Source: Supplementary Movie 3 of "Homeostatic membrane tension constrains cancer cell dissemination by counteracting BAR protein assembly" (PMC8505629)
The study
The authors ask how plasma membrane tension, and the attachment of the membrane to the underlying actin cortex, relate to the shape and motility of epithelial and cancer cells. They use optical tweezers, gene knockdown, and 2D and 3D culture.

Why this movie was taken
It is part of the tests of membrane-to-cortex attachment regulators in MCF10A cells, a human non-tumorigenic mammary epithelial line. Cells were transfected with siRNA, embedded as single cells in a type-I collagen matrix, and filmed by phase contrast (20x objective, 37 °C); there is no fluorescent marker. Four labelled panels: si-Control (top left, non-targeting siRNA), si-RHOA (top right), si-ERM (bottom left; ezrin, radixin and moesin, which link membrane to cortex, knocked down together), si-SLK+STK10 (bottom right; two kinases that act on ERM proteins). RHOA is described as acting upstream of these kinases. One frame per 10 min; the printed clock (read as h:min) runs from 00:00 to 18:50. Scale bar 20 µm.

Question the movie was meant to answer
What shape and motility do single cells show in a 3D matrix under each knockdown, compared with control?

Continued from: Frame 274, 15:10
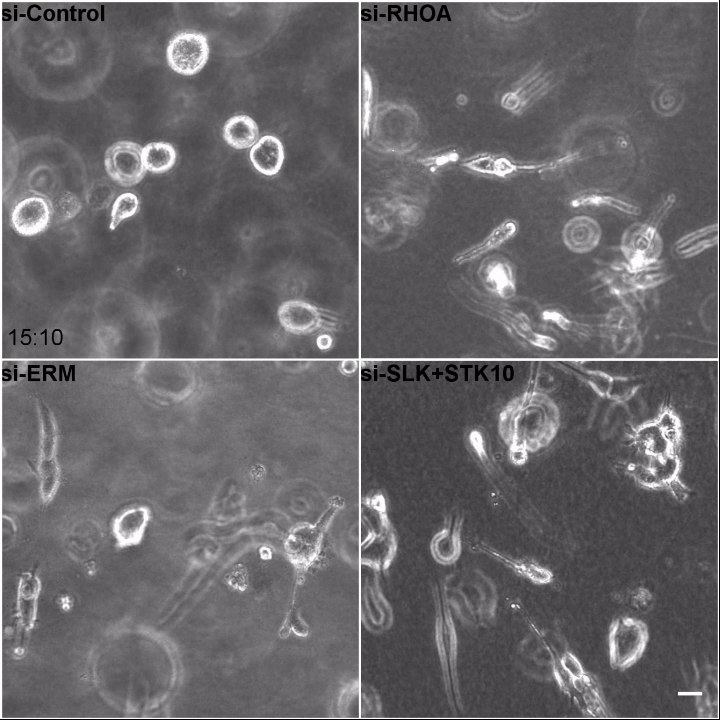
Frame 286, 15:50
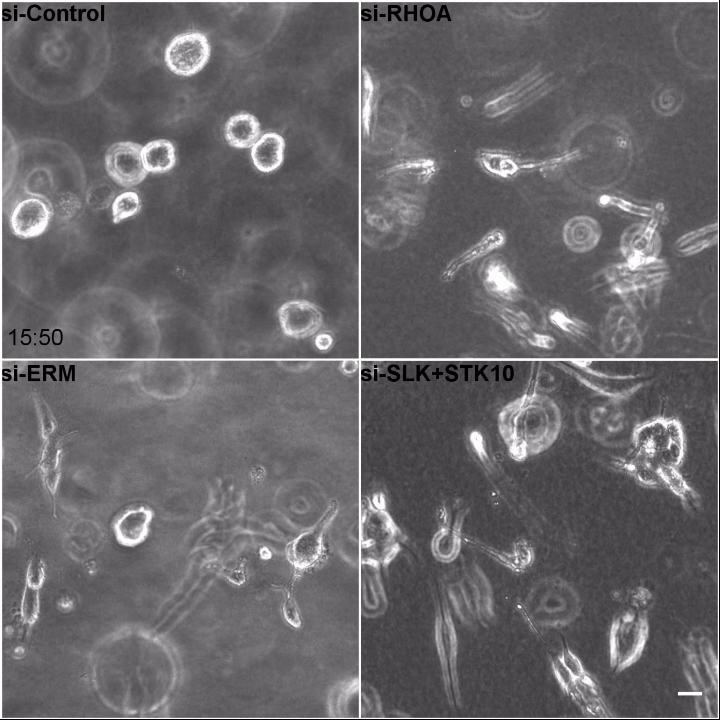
RHOA-depleted daughters turn separation into directed migration. The likely sisters keep moving in opposite directions, widening their gap from about 50 to a little over 80 µm. The shorter one advances its front while its compact rear keeps pace, so protrusion and contraction are coupled here. Among the paired cells, one withdraws its trailing end within 10 min, gathering its body behind a long process that stays put; its neighbour then forms a forked end on the side facing it.

An SLK+STK10-depleted spindle pulls its body into a rounded, curled mass but keeps a long, thin process. The spiky branched group becomes smoother overall while extending a blunt arm. A defocused cell rounds by 15:30 and looks lobed by 15:50, perhaps entering division.

In the ERM panel, the forked end condenses into a teardrop body on a thin link, favouring a separate cell. A spindle grows fine side branches.

Control cells withdraw their few processes and stay in place, consistent with a cortex that resists sustained protrusion.

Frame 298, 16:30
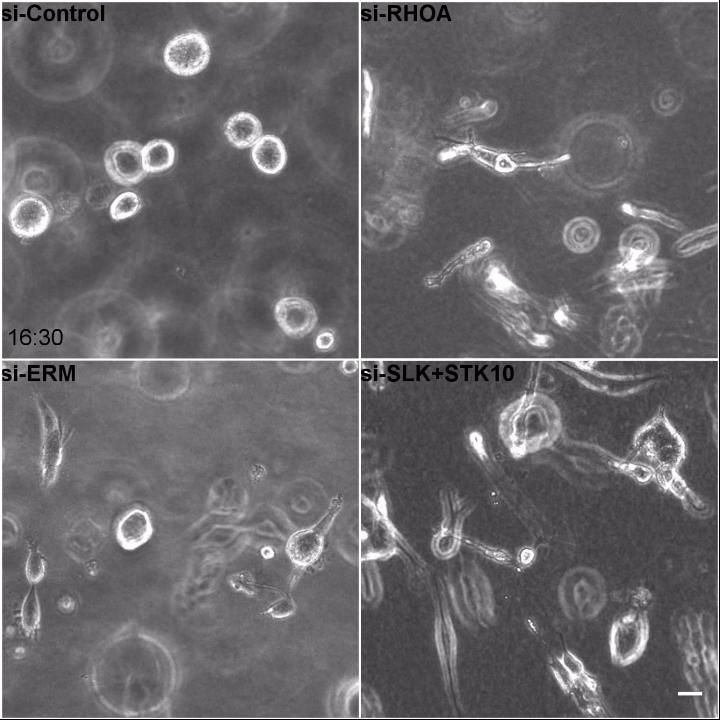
RHOA-depleted sisters now keep their polarity: over 40 min each crawls further along its own axis, widening the gap from a little over 80 to roughly 110 µm with little change in length. Front extension and rear retraction therefore remain coupled, probably through residual RHOA or other myosin regulators. Among the paired cells, the fork-ended one pulls its rear in and travels about 25 µm to meet its neighbour, which sends a shorter process toward it while keeping its opposite one. Contact or shared collagen tracks could guide this approach.

In the SLK+STK10 panel, the curled mass resolves by about 16:20 into a small round cell beside a thin, granular one, either a division or two cells that had overlapped. The defocused lobed cell elongates again by 16:30, fitting division followed by respreading, although two daughters are not resolved. The branched group's outline tapers into a new point, while a cell at the panel edge lengthens a process.

One ERM-depleted teardrop swings sideways to meet a small neighbour; an upper spindle withdraws its lower tip.

Control cells stay put, and an angular one smooths into an oval.

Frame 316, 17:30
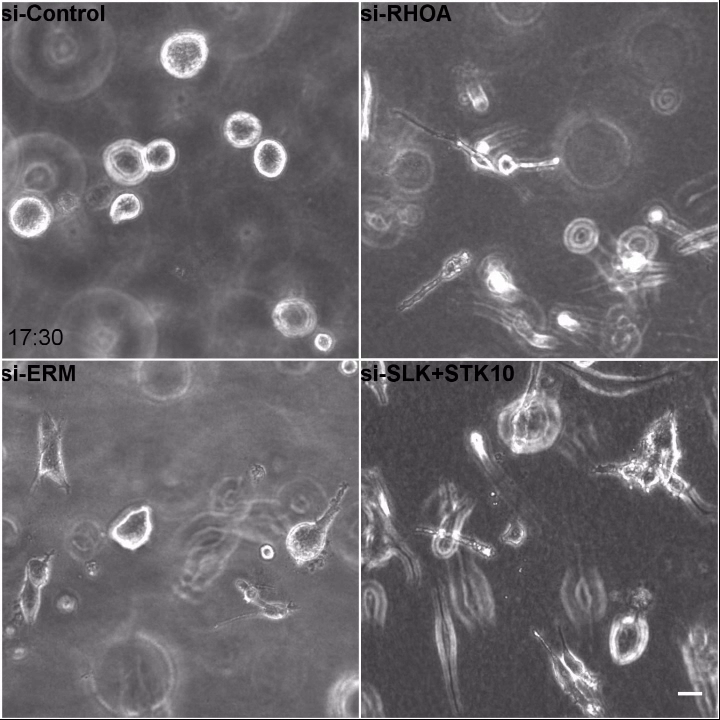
The RHOA-depleted sisters keep their polarity for another hour, so persistent migration is possible with little RHOA. The left sister's front, briefly forked at 17:10, advances between 25 and 30 µm and its rear about 20 µm. The other's rear moves some 25 µm the opposite way as its front meets a neighbour in projection, leaving roughly 150 µm between them. One paired cell gathers its body against its partner, then shows a thin process reaching well beyond its former end by 17:20, probably new protrusion rather than a retraction fibre.

The branched SLK+STK10-depleted group changes from teardrop to angular and multi-armed. The small round cell loosens after 17:00 and shifts about 20 µm from its thin neighbour, which slides the opposite way.

Without ERM, the large round cell becomes angular with its body in place, and the upper spindle broadens into a two-pronged end. The larger teardrop loses its lower link, while the small cells extend a fine process.

One control cell grows a short point; none travels appreciably.

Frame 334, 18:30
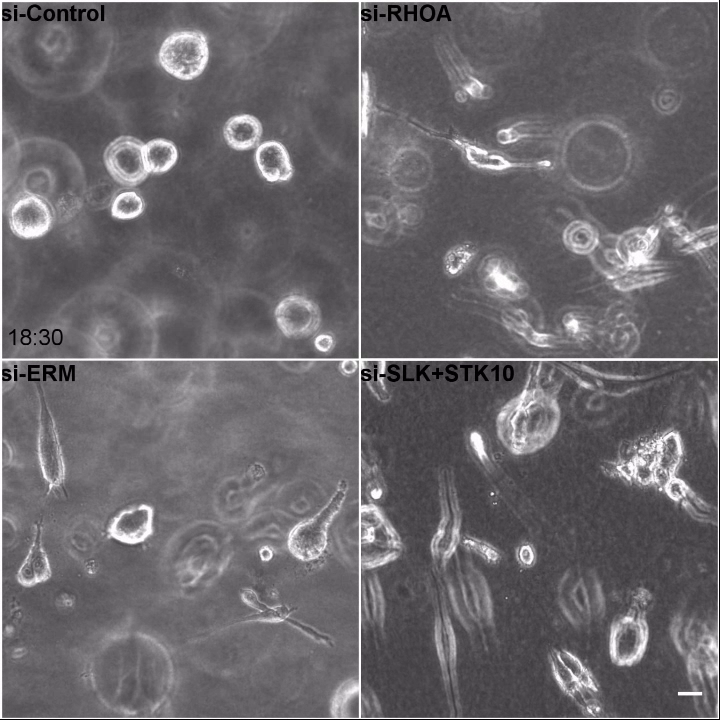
Contractile withdrawal now ends the persistent run in the RHOA panel. The left sister's long front collapses back by about 50 µm, mostly between 17:40 and 18:00, while its rear stays near its former place. It is left as a compact, knobby body, so the polarity I called persistent was temporary; lost anchorage, mitotic rounding or poor health could each explain this. Among the paired cells, a defocused neighbour moves clear, and the partners come to look like one continuous spindle, with no proof of fusion.

ERM-depleted cells show both sides of the cycle. A small cell sends a straight process roughly 40 µm into the collagen, and the upper two-pronged cell narrows into a longer spindle. A lower cell draws up its base, which becomes bilobed, perhaps two cells.

SLK+STK10-depleted cells mostly retract: the thin cell loses its long end, mostly between 17:40 and 17:50, and the branched group turns knobby, with a rounded body at one corner.

One control cell grows small lobes by 18:30, but none travels.

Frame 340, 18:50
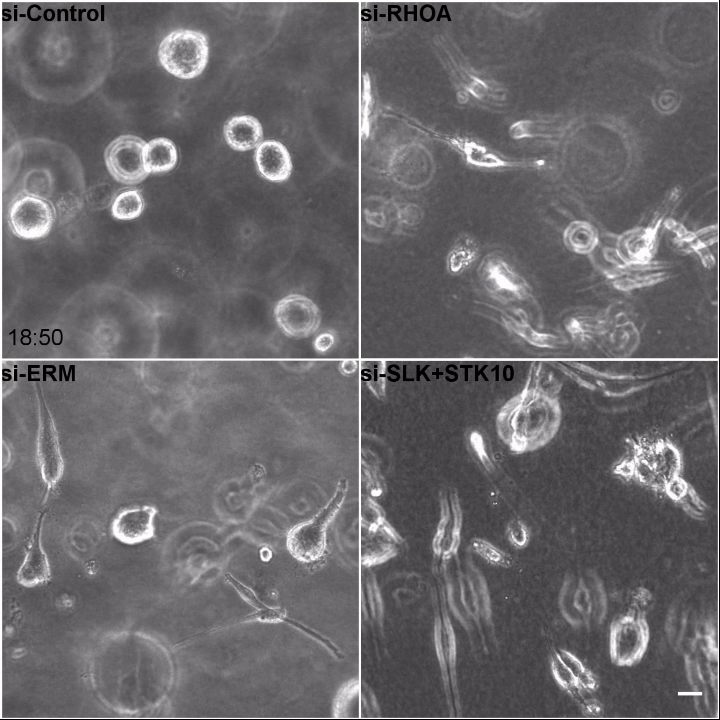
The movie ends with ERM-depleted cells still driving protrusions through collagen: over 20 min the small cells lengthen in opposite directions, one tip by about 20 µm and the other by 10–15 µm. The upper spindle's tip and the lower teardrop's process meet in projection, and the teardrop's bilobed base now looks like a single body, weakening my two-cell suggestion.

An SLK+STK10-depleted round cell loosens by 18:40 and shifts about 15 µm, while the branched group draws in a point and becomes more compact and knobby. The RHOA-depleted left sister stays compact, without re-extending.

The control cell's small lobes smooth away, fitting transient blebs, and no control body travels; the in-focus survivors end within about 15 µm of where they began.

Across the movie, all three knockdowns permit elongation, reversals and displacement that controls rarely show. The shared behaviour supports membrane-to-cortex attachment as a brake on protrusion. Poor retraction is a second route: in endothelial cells, blocking SLK and STK10 elongates cells and weakens Rho-driven contraction (PMC11378911). Tether strength is not measured here, and RHOA loss also affects contractility.

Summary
In collagen, actin-driven protrusion competes with a contractile cortex tethered to the membrane. From other work, SLK and STK10 phosphorylate ERM proteins, which strengthen that tether; RHOA acts upstream and also drives myosin contractility. At 00:00, most in-focus control cells are round, while each knockdown already includes elongated or branched cells. Controls later extend occasional processes, including two visible at 11:30, but their bodies barely move and the processes are withdrawn by 15:50. Knockdown cells cycle through elongation, branching, retraction and displacement. A slender ERM-depleted cell advances until about 07:30, then loses its front around 09:10–09:40. Likely divisions occur in every knockdown: SLK+STK10 near 01:30, 04:00 and 14:10, RHOA near 07:00 and 13:30, and ERM near 11:00. Some sisters crawl apart; the SLK+STK10 pair from 04:00 stays attached. Frequent retractions show that pulling survives. Weak attachment probably makes fronts easier to start, while stable migration still needs adhesion and coordinated rear retraction.

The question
The movie answers this partly: clearly for shape, less firmly for motility. Controls remain mostly round (00:00, 05:20, 18:50), and seven in-focus survivors stay within about 15 µm of their starting points. All three knockdowns contain spindles, forked or multi-armed cells, and several cells that move tens of micrometres (RHOA, 15:00–17:30; ERM, 05:20–07:30). Responses vary: a large ERM-depleted cell stays in place, and the branched SLK+STK10-depleted group changes shape with little net travel. One small field per condition, defocused neighbours and divisions prevent reliable speed or frequency comparisons. Two control cells abruptly turn granular, at 02:30 and 13:10, then fade, almost certainly dead; a small ERM-depleted cell also becomes granular after 02:30, so poor health is not confined to controls. Knockdown and attachment are not measured here. Elongation could also reflect weaker retraction: inhibiting SLK and STK10 elongated endothelial cells and impaired Rho-driven contraction (PMC11378911). In zebrafish progenitors, lower attachment raised blebbing and reduced directional persistence (PMC2994655), so the effect depends on context.

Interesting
All seven tracked control cells enlarge, widening by roughly a third to a half; the uppermost goes from about 27 to 41 µm between 00:00 and 18:50. Several also become lobed and then single again (04:40–05:50, 14:00–14:50). This could be growth without division, perhaps with failed cleavage, or swelling. I am confident of the wider outline, less of the volume because focus matters. Volume imaging with nuclear and cell-cycle reporters would test it.

Daughters in all three knockdowns begin respreading within about half an hour of cleavage, and some part within one to two hours (SLK+STK10, 01:30–02:30; RHOA, 13:30–15:00; ERM respreading, 11:00–11:30). Weak attachment might speed post-mitotic dispersal. I am moderately sure of the sequence, but no completed control division is clear. Chromatin and membrane labels, plus rescue with constitutively membrane-linked ezrin, would test it.

Protrusion often fails to carry the body along: RHOA-depleted fronts collapse around 08:40–09:00 and 17:40–18:00, and control processes (11:30) do not pull their cells. Migration may need anchorage beyond easy membrane deformation. I am confident of the uncoupling, unsure of the cause. Labelling adhesions, myosin and collagen, with traction measurements, would separate slipping fronts from mitotic rounding.

